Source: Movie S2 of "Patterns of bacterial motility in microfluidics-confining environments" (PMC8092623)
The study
The authors film individual cells of five motile bacterial species, differing in size and flagellar arrangement, in PDMS microfluidic structures of various geometries, without external flow or chemical gradients.

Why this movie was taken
It covers the straight-channel geometry. Five panels, left to right: Vibrio natriegens, Magnetococcus marinus MC-1, Vibrio fischeri, Pseudomonas putida, Escherichia coli. Each shows a row of parallel linear channels of different widths (the text discusses about 2 to 8 µm), 6 µm tall, seen from above. M. marinus is in PBS, the others in LB medium. Cells look bright on dark in some panels; the imaging mode and any labelling are not stated here. Overlaid lines are tracks coloured by the authors' categories: red, along the walls; green, sinusoidal-like; cyan, random. Each panel has its own clock, and the clocks do not agree with each other. No scale bar is visible.

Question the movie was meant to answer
How do cells of each species move within straight channels of different widths, and do the species differ?

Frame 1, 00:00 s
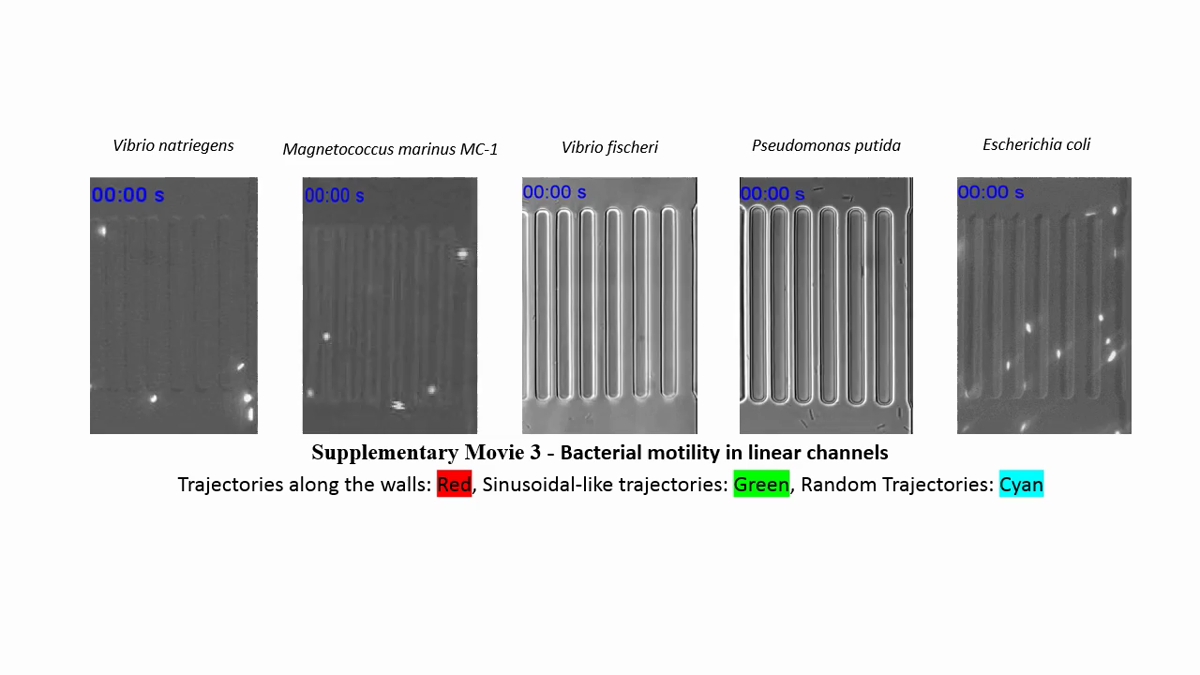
Five species of flagellated bacteria are about to explore narrow dead-straight corridors, with no flow or gradient to steer them. Each cell swims by rotating helical flagella, driven by ion-powered motors. From other work, E. coli bundles flagella from all over its body to run, and tumbles when motors reverse; vibrios and P. putida push or pull with polar flagella and reorient by reversing or flicking; the spherical M. marinus uses two flagellar bundles and is exceptionally fast [PMC7010408]. Near a surface, hydrodynamic interactions and steric contact tend to align swimmers with the wall, so channel width should decide whether a cell follows one wall, weaves between both, or wanders. The experiment asks how that outcome depends on body shape and flagellar layout.

At time zero no tracks are drawn. Several E. coli already occupy channels, whereas V. natriegens cells lie mostly near the channel ends and margins, and P. putida rods are mainly in the open areas outside, with a few in the outermost channel. V. fischeri cells are hard to make out. Two M. marinus cells are split into comb-like streaks, probably because they moved between interlaced video fields, while their neighbours are compact and round. One frame cannot establish swimming speed or wall preference.

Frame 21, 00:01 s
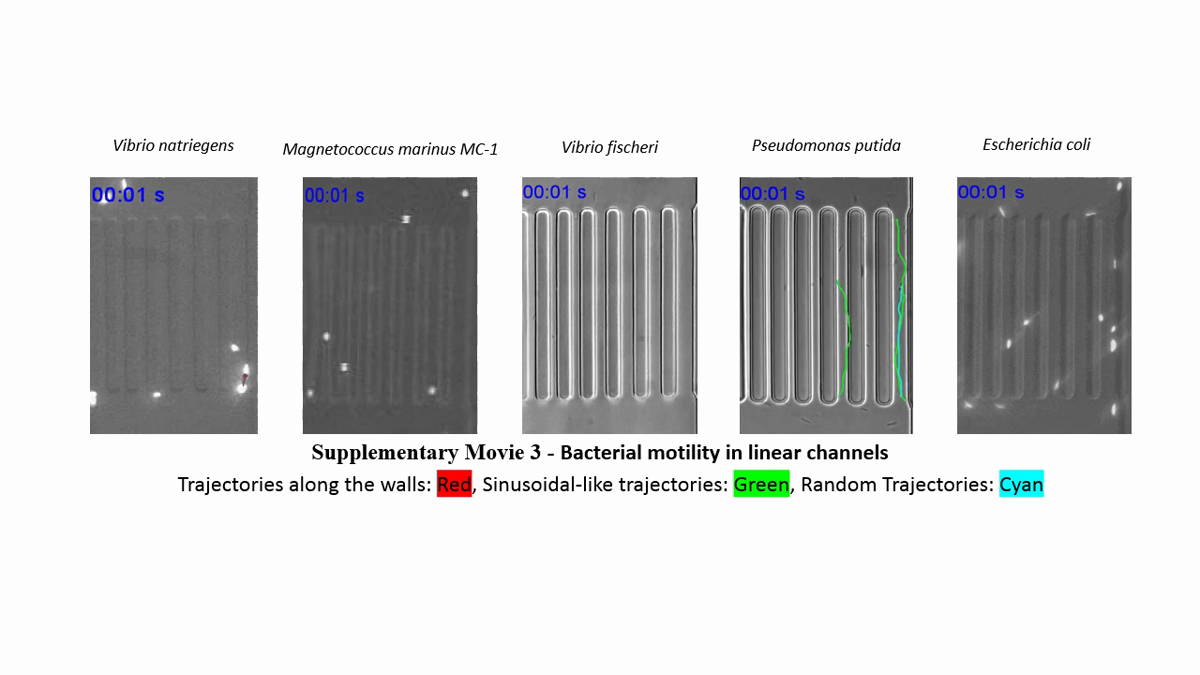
Two P. putida cells have swum into channels from the same end and advance without visible reversal, one about halfway and the other along nearly the whole channel. Their paths, classed as sinusoidal, shift gently from one side to the other. Wall contact and hydrodynamic coupling probably deflect each cell without trapping it, while polar flagella keep it going forward. A third path, classed as random, runs up the longer traveller's channel, so the same channel does not force the same behaviour.

A V. natriegens cell begins a short wall-following track at a channel mouth. One M. marinus cell enters from open fluid and still shows comb-like streaking, while three compact neighbours stay put, probably stuck or barely motile. Some E. coli shift between positions and others barely move; V. fischeri remains hard to see.

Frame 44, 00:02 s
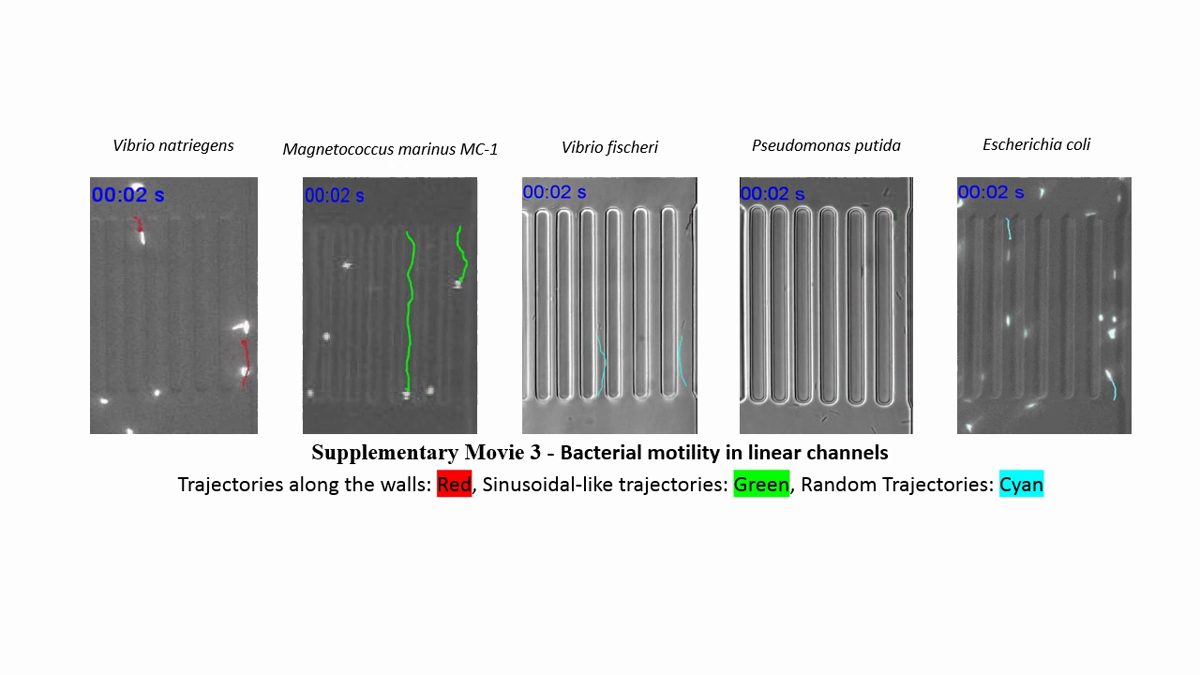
An M. marinus cell swims the whole length of a channel within about a second of its panel clock, without reversing. Its path wavers slightly but repeatedly and is classed as sinusoidal. The helix known in this species turns about once every 46 ms [PMC7010408], roughly one frame here, whereas each visible swing lasts several frames; rebound from the walls or slow steering therefore explains the waviness better, although a top view cannot prove it. A second cell enters another channel the same way, while an untracked one swims more slowly in the opposite direction, so bulk flow is not carrying them. Another untracked cell enters from open fluid, meets a compact neighbour near the mouth, stays against it for about 0.4 s, then turns back and leaves by the same mouth. So this species can make a U-turn inside a channel, probably provoked by the contact.

The third P. putida cell nears the far end before its track disappears. V. natriegens enters at one channel end and extends its track at the other, both classed as along the wall; these rods probably align with the surface, but progress is short. Two V. fischeri cells enter from the same end and cover about a third of a channel on gently curved "random" paths. Two E. coli also start short random tracks near channel ends.

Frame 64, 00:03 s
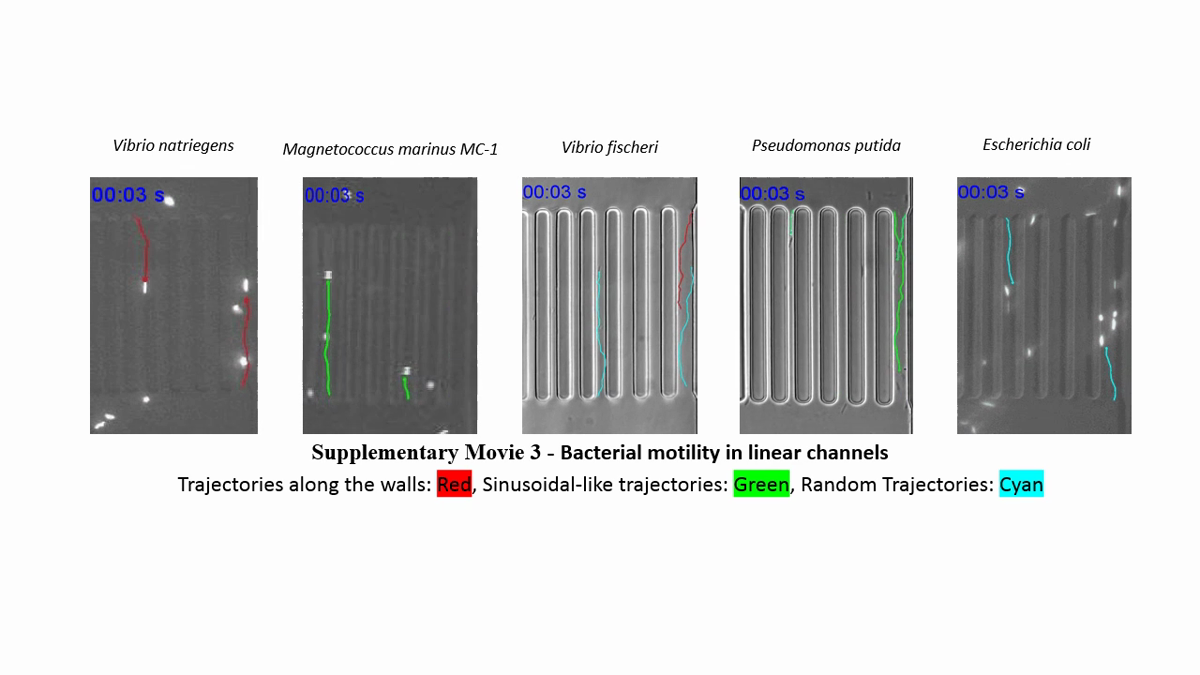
Two-way traffic now develops in several channels, which confirms that the cells drive themselves. The weaving M. marinus cell finishes its channel and exits, while two others enter from the opposite end. One covers over half a much straighter path, passing a stationary cell without turning back. Straight and wavy paths share the sinusoidal class; a narrower channel probably suppresses sideways excursions, though width is hard to judge here. The compact cell that was jostled near a mouth earlier now begins to creep along its channel, so it is neither firmly stuck nor inert.

One V. natriegens rod now holds a steady, almost straight course for about a third of its channel, supporting wall alignment. Its tracked counterpart moves slightly more slowly beside other cells, perhaps hindered by them.

In one V. fischeri channel, a wall-following cell and a "random" one travel in opposite directions and overlap lengthwise, apparently passing. P. putida again weaves down most of a channel, with a second sinusoidal track starting there and a random one elsewhere. Two untracked P. putida rods, one from each end, go less than a quarter of the way into channels and back out, probably by reversing flagellar rotation. The two tracked E. coli advance modestly without visible reversal, so no tumble interrupts these runs.

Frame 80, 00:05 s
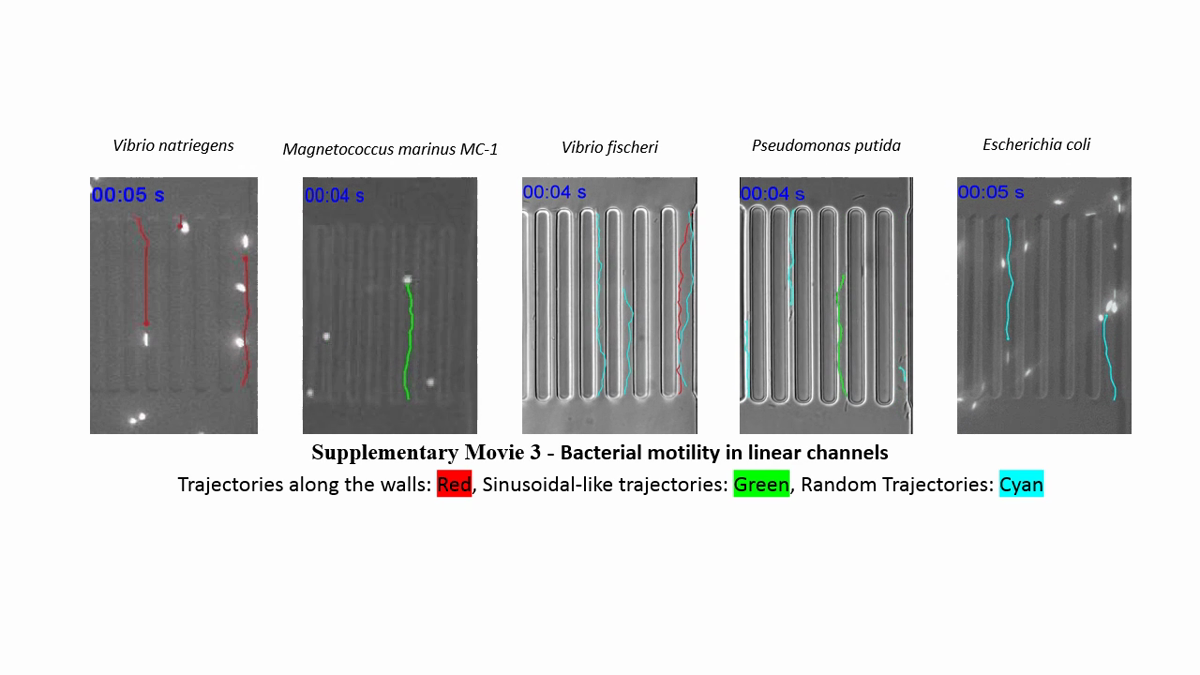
The second M. marinus cell slows sharply partway along its channel yet keeps its heading. It climbs quickly at first, then drops to roughly a third of that speed, and its comb-like streaking shrinks too, so the slowdown is probably real rather than a playback effect. Weaker motor output, wall contact or a more out-of-plane path could each explain it. The faster, straighter cell has exited.

The first V. natriegens rod stays nearly straight past the channel's midpoint, and a third starts a wall track at a channel mouth. The slower tracked rod leads two others travelling the same way and pulls ahead, so my suggestion that neighbours hinder it now looks unlikely. The last of the three, a very bright cell, only creeps.

V. fischeri's opposing pair nears opposite ends, so they did pass; one random-class cell crosses its whole channel and another enters. In P. putida, a weaving cell enters from the end used by the first travellers, opposite to the two just before it, while random tracks extend elsewhere. Both tracked E. coli keep advancing without visible reversal, one reaching a cell cluster. An untracked E. coli, however, has stopped about a fifth of the way into a channel and swims back toward the mouth it came in by, so this species also turns around under confinement.

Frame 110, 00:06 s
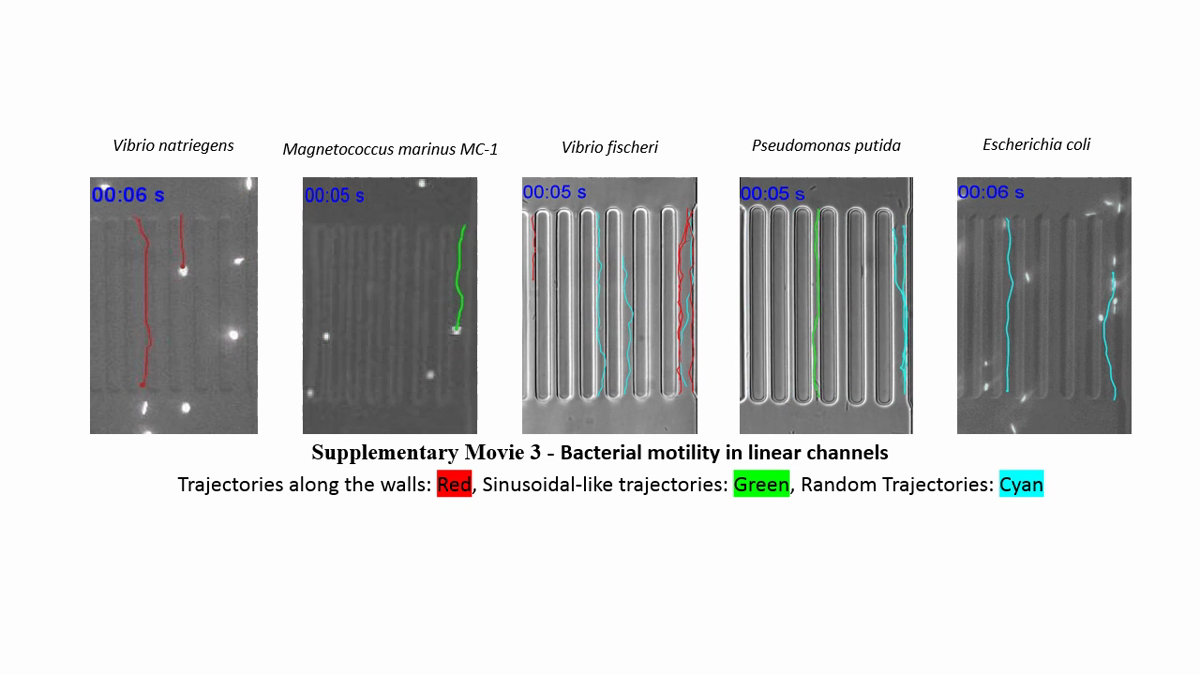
V. fischeri cells now turn back inside their channels, which their tracks do not show. The "random" cell gets about three-quarters of the way, where its track ends; the cell itself swims back about a sixth of the channel and then turns again toward the far end. In another channel, untracked cells from opposite ends also turn around, and the wall track that begins there follows one that has just turned near the mouth. Reversal of flagellar rotation probably drives these U-turns, but the cells are too faint to show whether the body flips. Meanwhile two wall-followers cross the outermost channel in opposite directions, one along each wall.

Two more M. marinus cells enter the same channel one behind the other, both weaving. The leader crosses quickly, while the follower moves at roughly half its speed. Since they share the corridor, flagellar output or out-of-plane path probably matter more than width. The slowed cell from before keeps its reduced pace into open fluid, so it was not stuck, and a lasting drop in propulsion now fits better than wall contact.

The first V. natriegens rod exits its channel without reversing, and the third follows a straight wall path for about a third of its own. P. putida traverses a channel on an almost straight "sinusoidal" path, while random tracks gather in the outermost channel. One E. coli nears its far end; the other passes the cell cluster, so contact did not trap it.

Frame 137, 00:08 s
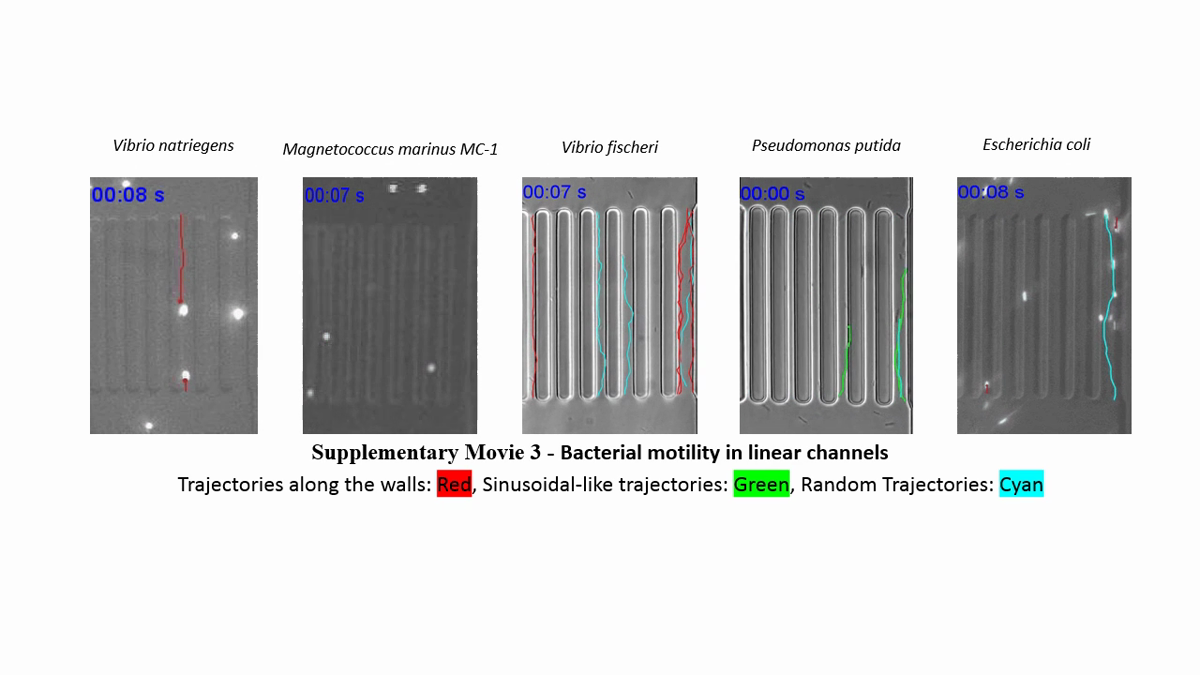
Two V. natriegens rods now swim toward each other in one channel. The third wall-follower creeps on to about the midpoint, while another enters from the open fluid at the far end and starts its own straight wall track. Neither reverses or turns aside, so their approach could test whether cells this close to a wall can pass.

The following M. marinus cell keeps weaving to the channel end and swims into open fluid, so its slower propulsion still sufficed for a full crossing. Two compact neighbours remain still and are probably stuck, but the third keeps creeping along its channel.

In V. fischeri, the new wall-follower completes its channel, and the cell that turned twice leaves by the far end although its random track gained no length. A small untracked cell shuttles back and forth in another channel, so turning is common in this panel. The remaining tracked E. coli reaches its far end without visible reversal, and two others begin the first wall-classed tracks in this panel, so E. coli is not uniformly random. An untracked E. coli that entered alone at about 3 s stops near mid-channel and starts back the way it came; its changing body angle suggests a tumble.

P. putida's clock has restarted at zero and its opening tracks recur, so these are a replay, not new cells.

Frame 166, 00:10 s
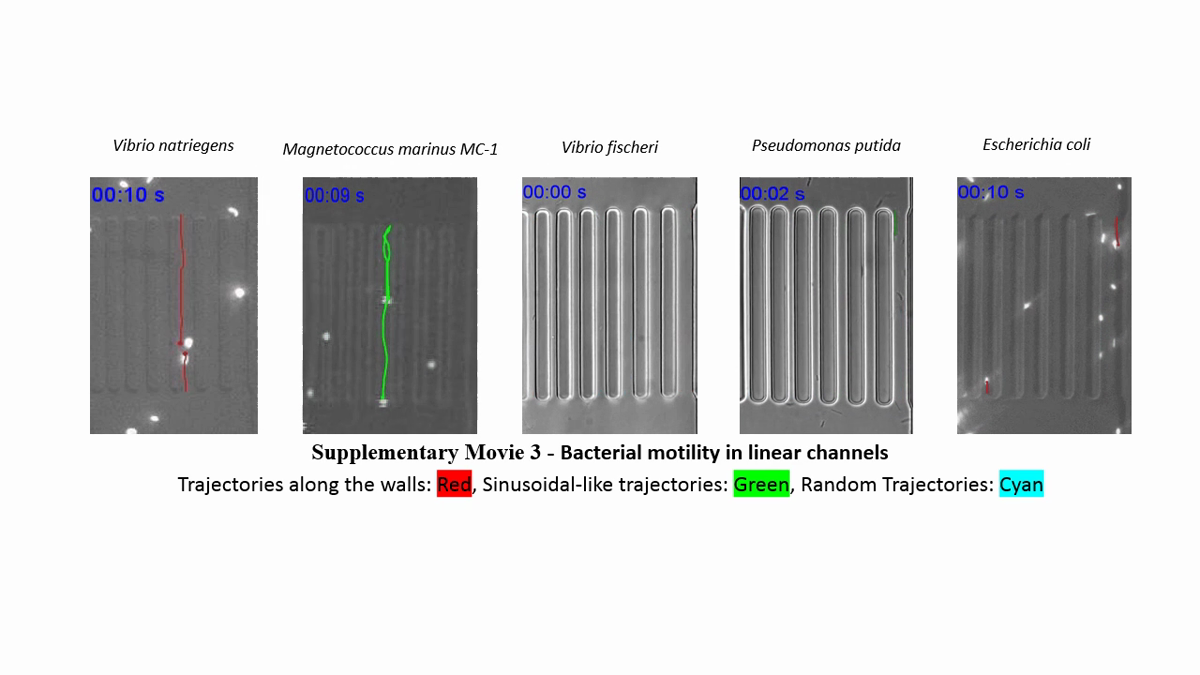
The two V. natriegens rods now meet head-on, and the encounter probably ends in a tight pass. They close steadily along the same straight line and touch end to end; now they lie diagonally, one displaced sideways. Their track tips suggest that each has begun slipping past the other, though contact makes identities uncertain. Neither visibly backs away. The opposing cell probably pushes them off their shared line while polar flagella keep driving each forward.

In M. marinus, two cells from open fluid enter one channel in succession. The leader has reached the far end at nearly constant speed, while the follower, at roughly half that speed, is short of midway. Their paths separate at the mouth and then almost coincide, so a shared corridor again sets the route but not the speed, as individual propulsion probably does.

One wall-classed E. coli extends its track modestly; the other hardly advances. V. fischeri's clock has restarted, and P. putida continues its replay, so neither adds new evidence.

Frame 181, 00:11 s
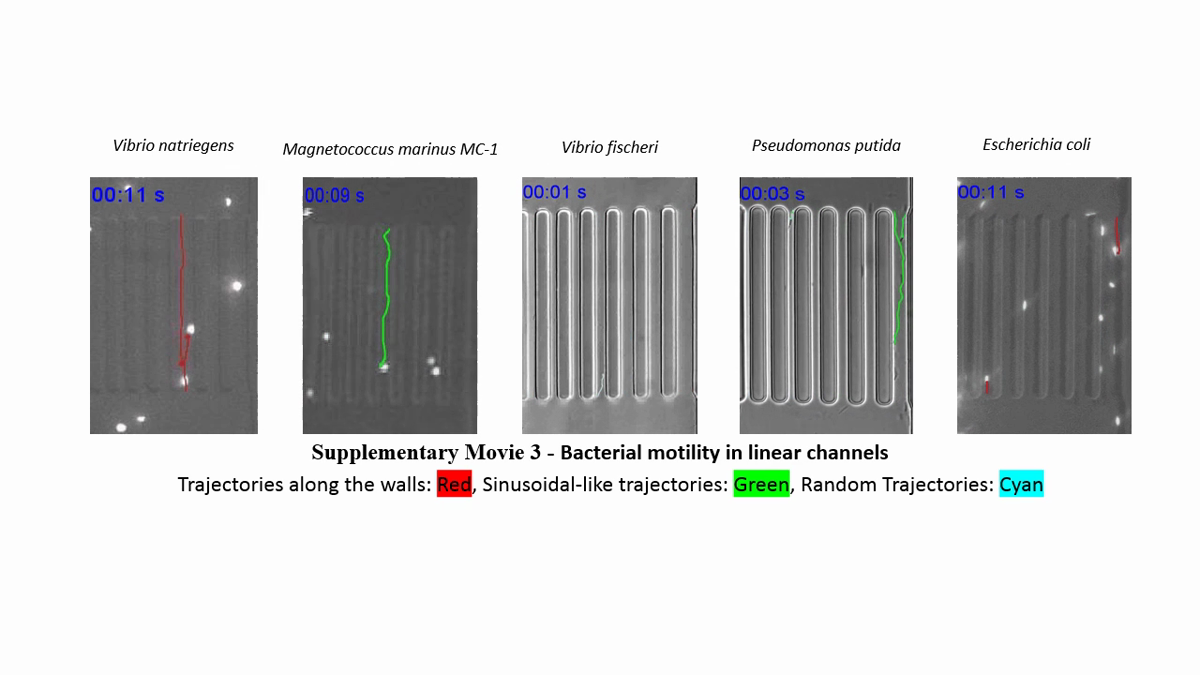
The two V. natriegens rods have separated and now swim apart along the channel, so the head-on encounter appears to have ended in a pass rather than a jam. After lying diagonally, they move off in opposite directions; the authors' tracks cross, one bending sideways while the other keeps straight, although contact still leaves a mutual reversal possible. Each line of travel runs through the meeting point without a measurable pause, which favours a pass: sustained polar thrust with a small sidestep was enough to clear the other cell. The straighter cell is now nearly at its channel end.

The M. marinus leader has gone, and its follower continues at a nearly steady pace to about four-fifths of the corridor, so its slowness is not a stall. Another, untracked cell enters a different channel from open fluid and loses its streaking as it draws beside the creeping compact neighbour; contact may be slowing it.

One wall-classed E. coli gains slightly and the other hardly moves. V. fischeri and P. putida remain in replay.

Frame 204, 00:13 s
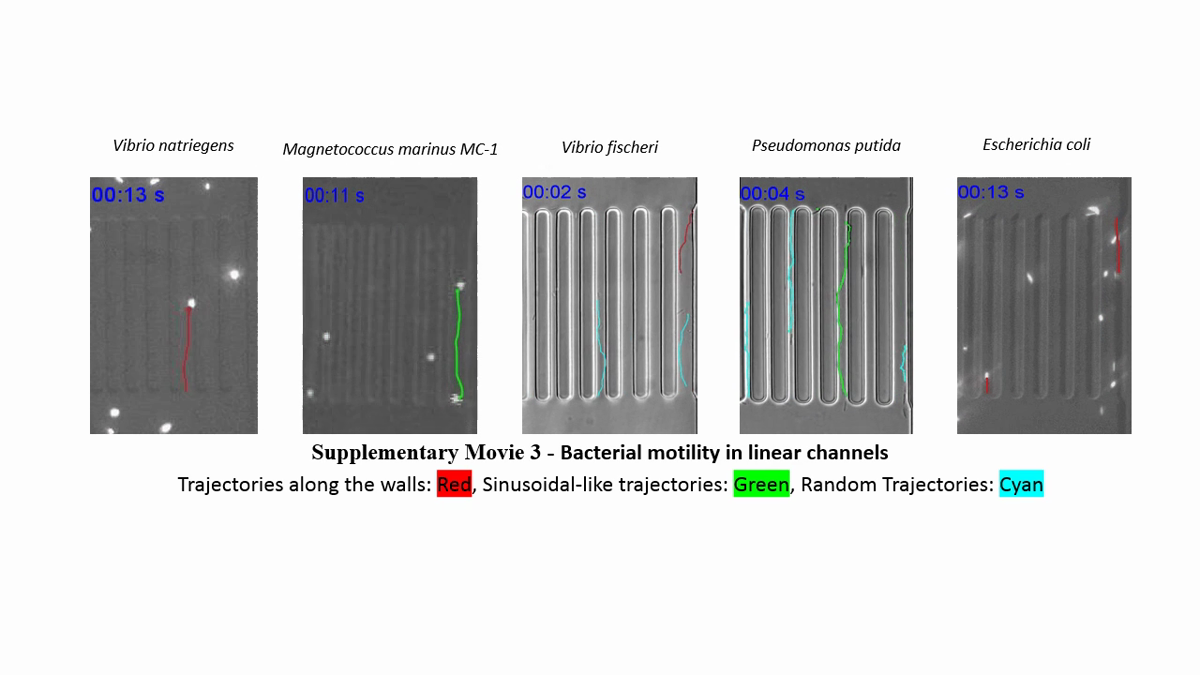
An M. marinus cell makes a U-turn after meeting another cell inside a channel. The swimmer that drew beside the compact neighbour stays in contact with it for about 0.4 s, then swims back out of the same mouth at speed, leaving the neighbour in place. Contact probably blocked the way or triggered the turn; free cells of this species reorient within 5 ms [PMC7010408], so the turn itself would be too quick to resolve here. The slow follower elsewhere completes its crossing. A new cell rapidly covers nearly two-thirds of the outermost channel on a gently wavering path, and another reaches the same mouth behind it.

The slow V. natriegens rod keeps creeping the way it was heading before the encounter, gaining about 12% of the channel, while the other leaves the opposite end and swims off into open fluid, moving faster. Each kept roughly its direction and pace, so a pass now looks likelier than a mutual reversal. Wall alignment persists in the rod that remains.

One E. coli wall track lengthens modestly; the other barely changes, perhaps because that cell is held at the surface. The lone untracked E. coli, which had turned forward again, reverses once more and backs up by nearly a fifth of its channel. V. fischeri and P. putida remain in replay.

